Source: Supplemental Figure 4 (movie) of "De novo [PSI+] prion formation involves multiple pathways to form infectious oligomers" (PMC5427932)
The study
The authors overexpress the prion domain of the yeast protein Sup35, which can induce the [PSI+] prion de novo, and follow living budding yeast (Saccharomyces cerevisiae) in 3D over time. They also test cell lysates biochemically and by transfection.

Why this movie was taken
It is one of four supplementary movies of single cells during induction. The cells are strain 74-D694, [psi-][PIN+], carrying Sup35PrD-GFP (prion and middle domains fused to GFP, green) on a copper-inducible promoter. They were induced for about 18 h, then put in fresh medium on coated glass; cells with diffuse fluorescence were chosen for filming. Single panel, GFP only. The methods give about ten z-layers, 0.5–1 µm apart, every 30 s or 1 min for up to 12 h, with deconvolution; the view is probably a maximum projection. The exact interval and scale for this file are not stated, and many frames may be duplicates.

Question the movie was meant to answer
How does the distribution of Sup35PrD-GFP in a cell change over time, and if any structures appear, what are their number, shape, position and movement?

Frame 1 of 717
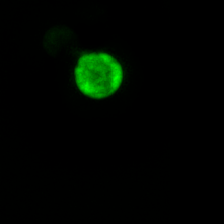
This budding yeast cell holds a large pool of Sup35PrD-GFP that is still dispersed through its cytoplasm, the state from which a prion could arise. Sup35 normally works as the translation termination factor eRF3. Its glutamine- and asparagine-rich N domain can fold into self-templating amyloid, while the charged M domain helps keep the protein soluble. The construct lacks the termination domain, so the GFP reports where the prion-forming part is, not termination activity. From other work, overexpression makes a rare nucleation event more likely, and [PIN+], usually the prion form of Rnq1, probably supplies a cross-seeding template. Hsp104 and its partner chaperones then cut fibres into seeds that can pass to daughters. The movie asks whether this pool stays soluble or collects into assemblies, and where.

The fusion protein fills the rounded cell with no discrete focus, ring or fibre. It is thicker around the periphery and weaker in the middle, probably because a vacuole excludes it and confines cytoplasm to the rim. The fine mottling could come from organelles or deconvolution, so it is not evidence of aggregation; oligomers too small to resolve remain possible. The cell shows no clear bud. A neighbour is far dimmer, probably expressing less fusion protein.

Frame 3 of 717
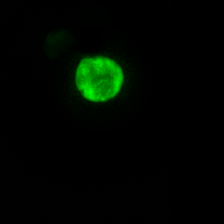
The Sup35PrD-GFP pool is still dispersed, with no discrete focus, ring or fibre, so visible assembly has not begun. What changes is where the protein looks dense. The broad patches near the periphery have shifted and changed outline, while the weaker centre persists. Soft-edged patches that rearrange like this fit soluble protein filling the cytoplasm between moving organelles better than fixed aggregates. The lasting dim interior still suits a vacuole, though without a vacuole marker that remains a guess.

A small, denser spot at the cell's edge is no stronger than the surrounding mottling, so I would not call it a nucleus of assembly unless it persists and grows. The cell and its dim neighbour have both shifted slightly, and a small turn of the cell or a change in focus could also account for part of the rearrangement. The cell has kept its size and shows no clear bud.

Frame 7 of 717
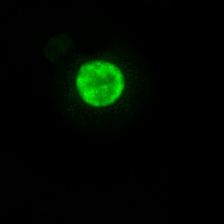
The Sup35PrD-GFP is still dispersed in the cytoplasm, and nothing in this interval is a convincing assembly. A tiny compact speck now stands out in the interior, beside the dense cytoplasm on one side, and a fainter dot lay at the same place earlier in the interval, inside a small dim pocket that has since filled in. The cell and its dim neighbour drifted together meanwhile, but the speck did not travel with them. A focus of prion-domain protein should move with the cytoplasm that holds it, so this is almost certainly a camera or deconvolution artefact showing through the cell. It also draws nothing from the pool around it.

The edge spot noted earlier has not persisted, which argues against its being a nucleus. The dim interior keeps changing outline, probably as vacuole lobes and other organelles shift within the cytoplasm. The cell remains unbudded.

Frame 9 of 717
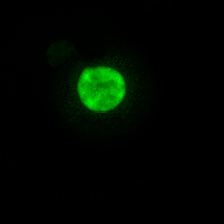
The Sup35PrD-GFP pool remains dispersed, with no focus that belongs to the cell. The cell and its dim neighbour have shifted together, probably through stage drift, and the faint speck again stayed fixed in the field instead of travelling with the cytoplasm.

Within the cell, the broad peripheral zone has resolved into a few denser, soft-edged patches, while the weaker interior persists. They are probably cytoplasm thickened between vacuole lobes and other organelles, since they lack sharp borders and the surrounding diffuse signal is not depleted, as it would be if assemblies were drawing in protein.

The cell's outline now has a slight shoulder on the side facing the neighbour. It could be an early bud or an old scar, and only sustained outgrowth would show budding. The flattened opposite edge, with its parallel stripe, looks like a processing artefact.

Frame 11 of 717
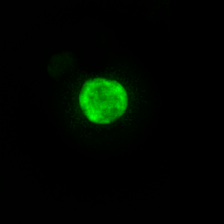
The Sup35PrD-GFP is still dispersed, but more of the dense cytoplasm now lies in a broad, uneven band around the periphery, with a weaker interior broken into several dim pockets. Vacuole lobes or other organelles pushing cytoplasm outward probably explain this. In other studies of prion induction, Sup35 prion domain forms peripheral rings after an initial dot stage (PMC4287349), so the band is worth following, but here it is wide, patchy and soft-edged, and the interior keeps plenty of signal. The dense patch at the pole away from the neighbour has moved with the cell, while the one nearest the neighbour has faded or merged into the band.

The cell and neighbour have drifted together by about a quarter of a cell width, and the stationary speck has again been left behind. The shoulder noted earlier has flattened instead of growing, which argues against a bud.

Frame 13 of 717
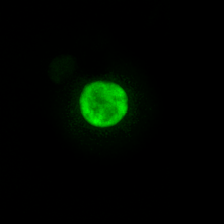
The Sup35PrD-GFP pool is still dispersed, and nothing in this interval counts as assembly. The peripheral band has evened out: the dense patch on the side away from the pole patch has softened, a broader one has formed lower on the same flank, and the formerly thin edge between that flank and the pole has filled in. Protein locked into a fixed peripheral ring should keep its pattern, so this reshuffling fits soluble protein in cytoplasm that shifts around organelles, although slight cell rotation could contribute. The pole patch has lasted longest, but it stays soft-edged and has not grown or drained its surroundings.

The interior now shows two main dim pockets separated by a denser bridge of cytoplasm, probably vacuole lobes with cytoplasm between them. The cell has rounded out without a bud. The speck again stayed fixed in the field while the cell and its neighbour drifted, which supports dismissing it as an artefact.

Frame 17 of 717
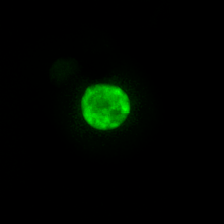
The Sup35PrD-GFP remains mostly dispersed while the cytoplasm carrying it is reshaped, and I still see no convincing assembly. The broad flank patch noted last time has become denser and narrower, making it the best candidate so far for local accumulation. However, its straight lower border stays fixed in the field as the cell drifts, so it is probably a processing seam, which makes the patch's shape and brightness unreliable. The patch would need to move with the cell and keep its contrast once clear of that line.

The pole patch, until now the most persistent, has loosened into several soft lobes, and a separate patch has appeared at the edge between it and the flank. A growing amyloid focus should stay compact, so this favours soluble protein in cytoplasm squeezed between organelles. One dim pocket stays near the middle and another now sits beside the flank patch, consistent with shifting vacuole lobes or slight cell rotation. The side facing the neighbour has flattened, but no bud has emerged.

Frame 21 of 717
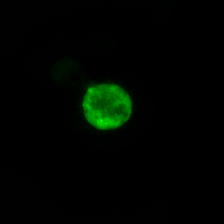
The cell now shows its first plausible candidates for Sup35PrD-GFP assembly, though most of the protein is still dispersed. One compact spot sits at the shoulder facing the neighbour and another lies within the dense cytoplasm of the opposite pole. Both appeared abruptly, late in the interval. They could be small prion-domain foci; other work describes one to a few first dots, one of them beside the vacuole (PMC4287349), while larger aggregates later lie near the cell periphery (PMC9321047). The shoulder spot coincides with a sharper corner in the outline, so it could instead be cytoplasm gathered at a bud site or old scar, although no bud has emerged.

The interior and much of the rim have dimmed relative to these spots, but the neighbour has dimmed nearly as much, so rescaling to the brightest spot explains most of it. The flank patch faded once clear of the seam, which confirms it was not a fixed deposit. The pole patch has regathered into one broad, soft mass. Persistence and growth, with the spots moving with the cell, would support assembly.

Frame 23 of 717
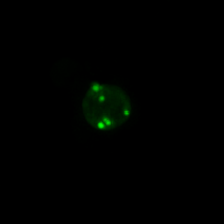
The cell has switched from a dispersed pool to one with discrete assemblies: Sup35PrD-GFP now sits in several compact, rounded foci, which strongly supports the assembly suspected last time. The two candidate sites, the shoulder and the pole, now hold much larger foci. The pole has a bright focus beside a close pair, while new foci lie near the opposite flank and in the interior. Most are near the periphery. The flank focus looks split, but a straight seam may cause that.

Near-synchronous appearance suggests a pool already primed to assemble, where early seeds rapidly capture soluble protein. Hsp104 fragmentation could spread seeds between sites, though independent nucleation is equally possible. The cell and neighbour hold their places, but with the frame timing unknown a pause in recording could also hide slower growth. Foci alone do not prove amyloid.

The cytoplasm looks about five times dimmer, but the unassembled neighbour dims almost as much, because each frame is scaled to its brightest point. Relative to the neighbour, the cytoplasm has fallen by only about a tenth or less, so most of the protein may still be soluble. A faint halo bulges outward at the shoulder, perhaps a small bud or just blur.

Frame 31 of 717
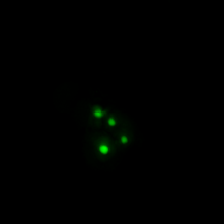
The cell is consolidating its assemblies: the several small Sup35PrD-GFP foci have become four larger, rounded ones. At the pole, the close pair first became one focus touching the bright one, then only a single, larger focus remained. Clumping or fusion probably explains this, although the contact was not resolved and overlap in projection remains possible. A round outline alone cannot tell liquid-like droplets from compact bundles of amyloid.

The foci move with different freedom. The shoulder and pole foci keep nearly the same spacing, as if locally held, while the interior one shifts back and forth and ends nearer the flank side, probably through cytoplasmic movement or jostling by organelles. Measured against the dim neighbour, which cancels the display scaling, the brightest assembly roughly doubles while the cytoplasm falls by about a fifth. That fits assemblies still capturing soluble protein, although the neighbour is now so faint that the figures are rough.

The flank focus became whole once clear of the fixed seam, which now cuts the shoulder focus, so its earlier split was an artefact. A similar halo surrounds the pole focus, making blur likelier than a bud at the shoulder.

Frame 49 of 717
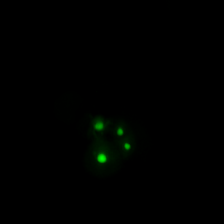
The four Sup35PrD-GFP assemblies persist as separate bodies, and the mobile interior one shows that a close approach is not enough for them to join. It swings in until it nearly touches the shoulder focus, backs off, returns, then moves away toward the flank focus. Back-and-forth motion like this suggests a loose assembly jostled by cytoplasm and organelles rather than directed transport. Without a volume view the two may have been at different depths, so this does not rule out liquid-like behaviour.

The spacing between the shoulder and pole foci shortened and only partly recovered, so I overstated how firmly they are held. Local confinement or cell rotation could explain this.

The pole focus remains the largest, with no clear further growth, so rapid recruitment has probably slowed. Splits and a side satellite recur along one line in the field, so they are likely seam artefacts, not fragmentation. Faint wisps beside the shoulder focus could be fibres, thin cytoplasm or deconvolution residue.

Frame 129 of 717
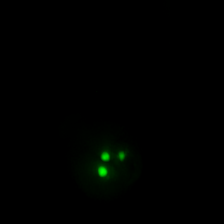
The cell has consolidated further, from four Sup35PrD-GFP assemblies to three. The mobile interior focus first overlaps the shoulder focus as a single spot and then comes apart again, so overlap in this projection is not yet fusion. It next blurs almost out of sight, probably by moving out of focus, and returns to press against the shoulder focus. This time the pair becomes one body that stays single and looks brighter than either parent, so coalescence or clumping is likelier than a passing overlap.

The combined focus leaves the shoulder and approaches the pole focus. It dims and blurs on the way, then recovers, which suggests it moved out of focus instead of dissolving. The two touch or overlap, yet are now clearly separate again. They may have been at different depths, or they may be cohesive solids that do not readily fuse; this contact cannot distinguish gel from amyloid.

The pole focus has widened by about a tenth. The flank focus also shifted widely. My idea that the shoulder focus was locally held now looks wrong, since it moves freely, though cell rotation may contribute.

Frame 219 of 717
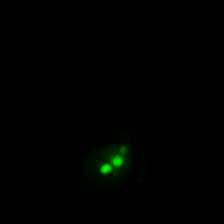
The cell keeps its three Sup35PrD-GFP assemblies, and the two large ones now show most clearly that they can meet without becoming one. The combined focus dims and blurs, regains its brightness pressed against the pole focus, then overlaps it for a sustained stretch while the pair turns. The two finally part as separate bodies, though I cannot tell which is which after the overlap.

Freely flowing droplets in real contact would be expected to round up together, so this favours stiff, cohesive bodies, either gel or amyloid. The earlier joining could mean that assemblies harden with age, but this is a guess. They may also have passed at different depths. The fine stripes between them mark a processing seam, not fibres.

The smaller flank focus ends closer to one large focus and fainter. The combined focus's recovery makes a depth change likelier than dissolution. Faint cytoplasm is visible again, but display rescaling could explain that, so it does not show protein release.

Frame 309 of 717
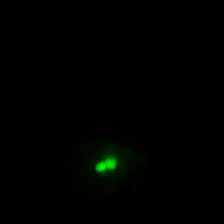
The cell's two large Sup35PrD-GFP assemblies have come together again and stay side by side without merging. Their gap closes, briefly reopens, then closes again as the pair turns slightly, and a clear waist remains where they meet. Fluid droplets in real contact should lose that waist and round up, so this adds modest support for stiff gel-like or amyloid bodies, although a difference in depth could still mimic contact. The one nearer the former flank focus widens by a tenth or more, ahead of its partner, without losing brightness relative to it. Slow growth is plausible, though blur cannot be excluded.

The small flank focus fades early to a faint patch, sharpens again briefly into a compact spot, then spreads into a haze beyond the large pair and is no longer distinct. A dissolving body would not be expected to recover, so drift through the imaged depth is the likelier cause of at least the first fading, and slow dissolution, perhaps with Hsp104 help, is only possible. Absorption is less likely because its last haze lies apart from the nearby large focus. The cell thus shows two distinct assemblies, but it may still contain three.

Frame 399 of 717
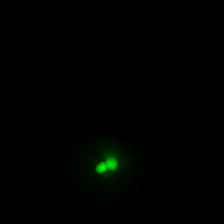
The cell's two large Sup35PrD-GFP assemblies have settled into a lasting partnership: they stay side by side through the whole interval and still do not merge. They shift and tilt slightly together, and the gap opens a little midway and then narrows, but the waist never fills in. This longer contact strengthens the case for stiff gel-like or amyloid bodies, although one lying partly above the other remains possible. Earlier the assemblies wandered apart between encounters, so they may now adhere to each other or be trapped together by organelles.

The assembly nearer the former flank focus stays softer-edged and dimmer than its partner but widens by a further few percent while their relative brightness holds. Defocus alone should dim it as it spreads, so slow addition of protein remains plausible. The small flank focus has not returned as a bright body. Instead a few very faint specks, about a twentieth as bright as the large pair, lie along an arc on the flank side that is probably the cell's edge. They could be tiny assemblies, autofluorescent granules or processing residue. A faint patch beside the waist persists and shifts with the pair; it could be a remnant, nearby cytoplasm or deconvolution residue.

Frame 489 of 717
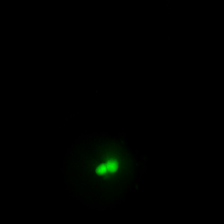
The cell's Sup35PrD-GFP has reached a near-stable arrangement: the same two large assemblies remain pressed side by side, still unmerged. They shift by only a fraction of their own width and tilt slightly as a pair. The notch between them looks a little shallower at the end, but it varied along the way, so I would not read that as the start of fusion. A waist lasting this long adds to the case for stiff bodies, gel or amyloid, that adhere without flowing together, although overlap in depth is still not excluded. In other work, small mobile early foci mature into larger, less mobile aggregates (PMC9321047), and this cell's loss of movement fits that course.

No new bright focus has formed and the small flank focus has not returned, but the few very faint specks along the cell's probable edge persist and could be minor assemblies or unrelated granules. Probably too little soluble protein remains to build another large body, with the existing ones taking up what is made, yet neither clearly grows here. The faint patch by the waist keeps its place beside the pair, so it may be attached material, though blur remains possible.

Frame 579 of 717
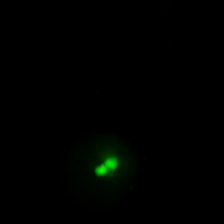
The cell's two Sup35PrD-GFP assemblies now turn as a pair, mostly late in the interval, and still do not merge. The one nearer the former flank focus swings around its partner by perhaps 20 degrees while they stay in apparent contact, and it brightens to match its partner during the swing before slipping back, as a turning or refocused body might. The notch between them is deeper at the end, so the earlier shallowing was not the start of fusion. The faint patch beside the waist swings the same way, roughly as it would if it turned with the pair. That favours material attached to the assemblies or cytoplasm rotating around them, rather than a fixed artefact, though its squared edge may come from processing.

The partner's outline has become uneven, with a small lobe toward the waist. A fluid droplet should be rounder, so this fits a stiff, composite body, but a change in viewing angle could also reveal it. Organelle movement or a slight turn of the whole cell probably drives the rotation. Neither assembly clearly grows, and apart from the very faint specks at the cell's edge no other focus is seen.

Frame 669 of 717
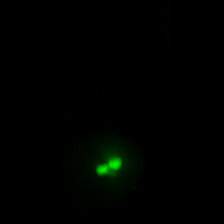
The cell's two Sup35PrD-GFP assemblies still have not merged, and their spacing breathes instead of changing for good. They ease apart slightly and the notch deepens for much of the interval, then they draw close again, turn together by roughly 10 degrees, and at the very end a narrow dark gap opens as the assembly nearer the former flank focus shifts away. That last gap is sudden and no wider than one about as long as a single recorded step would allow me to judge, so it may be a brief jostle or a turn in depth. Repeated easing apart after such long contact fits stiff gel-like or amyloid bodies that adhere weakly or are held together by surrounding organelles, and gives no sign of fusion.

The two assemblies trade places as the brighter body several times, with the one nearer the former flank focus slightly ahead at the end. Such flicker suggests refocusing or rotation and not new recruitment. That assembly keeps its full width even when it is the brighter one, so its breadth is probably real and not just defocus. The faint patch persists below the gap, so it may be attached material or cytoplasm. No new large assembly has formed.

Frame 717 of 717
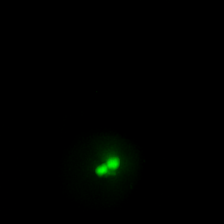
The cell ends the movie with its Sup35PrD-GFP still held mainly in two large, unmerged assemblies. The dark gap closes at once, so it was a brief excursion, probably jostling or a turn in depth. The pair then stays in apparent contact, tilting by only a few degrees and easing slightly apart at the end. Repeated approach without rounding up still favours stiff gel-like or amyloid bodies, though neither material state nor true contact is proven here.

The assembly nearer the former flank focus is now usually the brighter as well as the broader of the two, until they are about equal in the last frame. Its outline is smooth again, so the notch seen earlier was probably a viewing or processing effect. Its partner keeps an elongated side toward the waist, and the faint patch still accompanies the pair. One or two very faint specks remain at the cell's edge.

Overall, the cell passed from a dispersed pool through abrupt multifocal assembly to a few consolidated bodies, with no resolved ring or fibre. Whether this produced heritable [PSI+] cannot be judged, since no daughter cell was seen receiving an assembly.

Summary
Sup35's prion domain can convert from soluble protein into self-templating amyloid. From other work, overexpression and [PIN+] make that first step more likely, and Hsp104 can fragment fibres into seeds. The frame interval is unstated, so times are frame numbers. In frames 1–17 the cell kept Sup35PrD-GFP dispersed, with dim areas that were probably vacuole or other organelles. Two candidate foci appeared by frame 21, and several compact foci, mostly peripheral, by frame 23. The cytoplasm then looked five times dimmer, but the neighbour dimmed almost as much because each frame is scaled to its brightest point; relative to the neighbour the cytoplasm fell only about a tenth or less at first and roughly a quarter by frame 31. The cell consolidated its assemblies to four by frame 31 and three by frame 129, apparently through coalescence or clumping. The small flank focus faded after frame 219, sharpened briefly near frame 251, and was lost by frame 309. Two large assemblies remained side by side to frame 717, turning and briefly separating without merging, while one slowly broadened. Neither amyloid structure nor inheritance was tested here.

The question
The movie answers partly. It clearly shows Sup35PrD-GFP passing from a dispersed pool (frames 1–17) to discrete assemblies (frames 21–23). Several compact, rounded foci, mostly near the periphery, became four (frame 31), three (frame 129) and finally two larger rounded or oval bodies (frames 309–717), with a few very faint specks along the cell's probable edge. Early foci moved back and forth and made repeated close approaches; later the pair mainly tilted and turned together, in line with reports that mobile early foci mature into larger, less mobile aggregates (PMC9321047). I resolved no ring or fibre. Focus shifts, processing seams and a single projected view leave true contact, fusion, exact number and small structures uncertain. Unknown timing prevents rates, and per-frame scaling with a very faint neighbour allows only a rough estimate of soluble-protein loss.

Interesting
First, several foci appeared almost together (frames 21–23), before the cytoplasm was much depleted. The cell may hold a primed pool in which one nucleation event spreads quickly, or many sites may nucleate independently. I am confident of the abruptness between frames, but not of the mechanism, and a pause in recording is not excluded. Faster 3D imaging with unscaled intensities, with and without Hsp104 inhibition by guanidine, would test spreading.

Second, foci apparently joined early (frames 23–129), but the large pair later stayed distinct (frames 219–717), even as one body broadened by roughly a fifth. Assemblies may harden with age; confidence is moderate that they do not flow together, low for hardening. Photobleaching assemblies of different ages, with full z-stacks to confirm contact, would test this.

Third, the small flank focus faded, briefly sharpened and then disappeared (frames 219–309). The recovery favours drift out of the imaged depth, but other work reports that early dots away from the vacuole can disappear (PMC4287349), so dissolution, perhaps through Hsp104, remains possible. Confidence in dissolution is low. Deeper z-stacks, total-intensity tracking and Hsp104 inhibition would separate these.

